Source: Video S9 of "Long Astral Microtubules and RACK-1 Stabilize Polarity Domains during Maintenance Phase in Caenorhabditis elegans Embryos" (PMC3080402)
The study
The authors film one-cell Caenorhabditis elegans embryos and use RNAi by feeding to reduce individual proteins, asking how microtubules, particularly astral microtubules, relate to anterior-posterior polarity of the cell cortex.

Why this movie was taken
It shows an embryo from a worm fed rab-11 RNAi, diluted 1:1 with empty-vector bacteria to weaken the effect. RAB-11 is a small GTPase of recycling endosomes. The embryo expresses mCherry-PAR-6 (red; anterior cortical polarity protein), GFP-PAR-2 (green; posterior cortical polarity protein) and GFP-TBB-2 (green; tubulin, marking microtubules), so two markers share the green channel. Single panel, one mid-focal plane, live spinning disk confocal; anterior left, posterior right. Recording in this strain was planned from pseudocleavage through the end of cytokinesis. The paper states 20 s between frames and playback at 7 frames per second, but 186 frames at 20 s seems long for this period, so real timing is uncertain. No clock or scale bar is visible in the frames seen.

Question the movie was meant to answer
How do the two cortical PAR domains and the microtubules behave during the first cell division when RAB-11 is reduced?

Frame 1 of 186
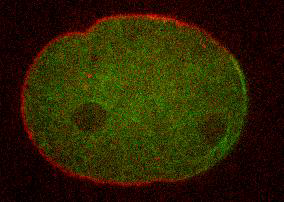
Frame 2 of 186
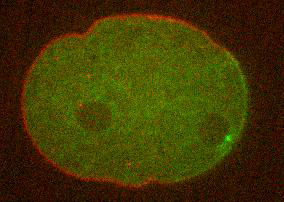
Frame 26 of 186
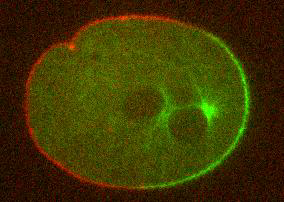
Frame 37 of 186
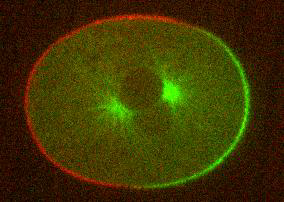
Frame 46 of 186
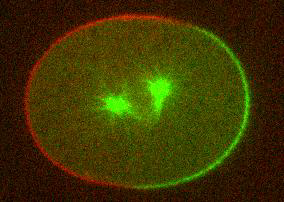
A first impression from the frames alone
A third nucleus-like body travels with the maternal pronucleus. Seen: a round, tubulin-excluding body, smaller than either pronucleus, is clear by frame 6. It keeps pace with the maternal pronucleus and by frames 22-27 sits beside the centrosomal array, with fibres running between it and the paternal pronucleus. No polar-body-like GFP spot lies outside the embryo. Known: nuclei are carried along centrosomal microtubules by dynein. Inference: the shared movement fits an enveloped nucleus better than a passive vacuole. It may hold maternal chromatin retained after failed polar body extrusion, which would change ploidy and confound every later timing comparison.

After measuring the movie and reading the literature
Extra small nucleus-like body joins the pronuclei
In the single filmed worm egg with reduced RAB-11, a third, smaller nucleus-like body moves with the egg nucleus to meet the sperm nucleus; it may hold maternal chromosomes that should have left in a polar body, but no DNA marker was filmed to test this.

What cannot be tested comes first. There is one rab-11(RNAi) movie, in one plane, with no DNA or nuclear-envelope marker and no record of meiosis. Identity, cause and frequency are therefore untested, and my measurement of background flow failed.

The observation itself is right, in 1 of 1 rab-11(RNAi) embryos. A third round body that excludes tubulin lies beside the maternal pronucleus, is clear by frames 6-8 and is followed to frame 30. It is about half a pronucleus in diameter and darker than each of 400 random cytoplasmic sites in 5 of 5 tested frames. It advances as far as the maternal pronucleus over frames 8-16 (20 pixels each). At meeting it slips between the two asters while the maternal pronucleus turns back. Microtubules outline its border with the paternal pronucleus at frames 24-27. It then vanishes while both large pronuclei remain, probably by leaving focus. It was seen in 0 of 4 usable embryos of other genotypes.

The likeliest identity, about 60%, is an unextruded polar-body nucleus. A fragment of the maternal pronucleus (20%) or a drifting vacuole (15%) remains possible. Only two asters are seen, against a second sperm. No polar body is seen outside in 186 frames, where the same test finds one in 56 of 75 control frames. Several things count against me: the zen-4 embryo also shows no polar body but no third body; published retained polar bodies usually lag, and this one does not; the body is small and paler than the pronuclei; the embryo's roundness is only suggestive.

A small body beside the P1 nucleus at frames 130-142 might descend from it, but the dnc-2 embryo has paired P1 bodies too.

Fig. 4G is this embryo near frame 26 and contains the body as an unlabelled shadow. Fig. 5 does not plot it, and the passages I read do not mention it.

The phenomenon is known. The nearest paper opened, on gbf-1(RNAi), shows three nuclei at pronuclear meeting from failed second polar bodies; eggshell-defective embryos do the same. RAB-11.1 depletion is known to block cortical granule exocytosis and end in multinucleate one-cell embryos. What is left is one further probable example, under mild rab-11 RNAi, and a caution that this embryo may carry extra maternal chromatin. Histone imaging through meiosis in z-stacks, in many embryos, would settle it.

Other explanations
1. Split maternal pronucleus or micronucleus from stray meiotic chromosomes, about 20%. For: half the diameter, moves with the maternal pronucleus; stray meiotic chromatin reported with eggshell defects. Against: separate by about 35 px from the start, never fuses in view. Needs a DNA marker.
2. Vacuole or inclusion carried by cytoplasmic flow, about 15%. For: central cytoplasm streams posteriorly in pseudocleavage (established knowledge); paler than pronuclei; flow not excluded by my measurement. Against: keeps moving in frames 16-24 and ends between the asters like a nucleus.
3. Second sperm pronucleus, about 4%. Against: no extra centrosome pair in this plane; starts beside the maternal pronucleus.
4. Imaging artefact, below 1%. Against: it moves and deforms against neighbours, is below every random site, and is in the published panel.

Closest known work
Nearest: PMC3686754 (opened): gbf-1(RNAi), a trafficking knockdown. Second polar body extrusion often failed, 'seen by the presence of 3 nuclei' at pronuclear meeting; polar body defects in around 30% of fertilized oocytes. Same: configuration and stage. Differs: gene; an ER marker outlines the nuclei there.
PMC1635065 (opened): eggshell genes gna-2 and chs-1. The unextruded second polar body often migrated to the pronuclei, usually lagging. Same: migration. Differs: gene, histone marker, the lag.
PMC5603424 (opened): review. RAB-11.1 depletion blocks cortical granule exocytosis and ends in multinucleate, osmotically sensitive one-cell embryos (citing Sato et al. 2008, not opened); argues that polarity defects in many eggshell mutants are likely indirect.
PMC2397322 (tried; not in the open collection).
Left as new: only one example of a migrating third body after diluted rab-11 RNAi in an embryo that still polarises and divides, identity unproven.

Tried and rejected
Disc-fit tracking: radii saturated; replaced by thresholding, which itself misses the body in frame 6, undersizes it at 18 and 26, and returns unrelated patches. Patch correlation for cytoplasmic flow: peaks at 1-4 SD, even the maternal pronucleus not followed reliably, so it neither supports nor excludes drift. A small dark spot at (93,57) stays at the same pixels from frame 4 to 138; S7 has a similar fixed spot at (110,56), so it may be optical and is not used as a vacuole control or fourth body. P1 paired bodies are not specific: S12 (dnc-2) shows them. Red-channel contrast: uninformative.

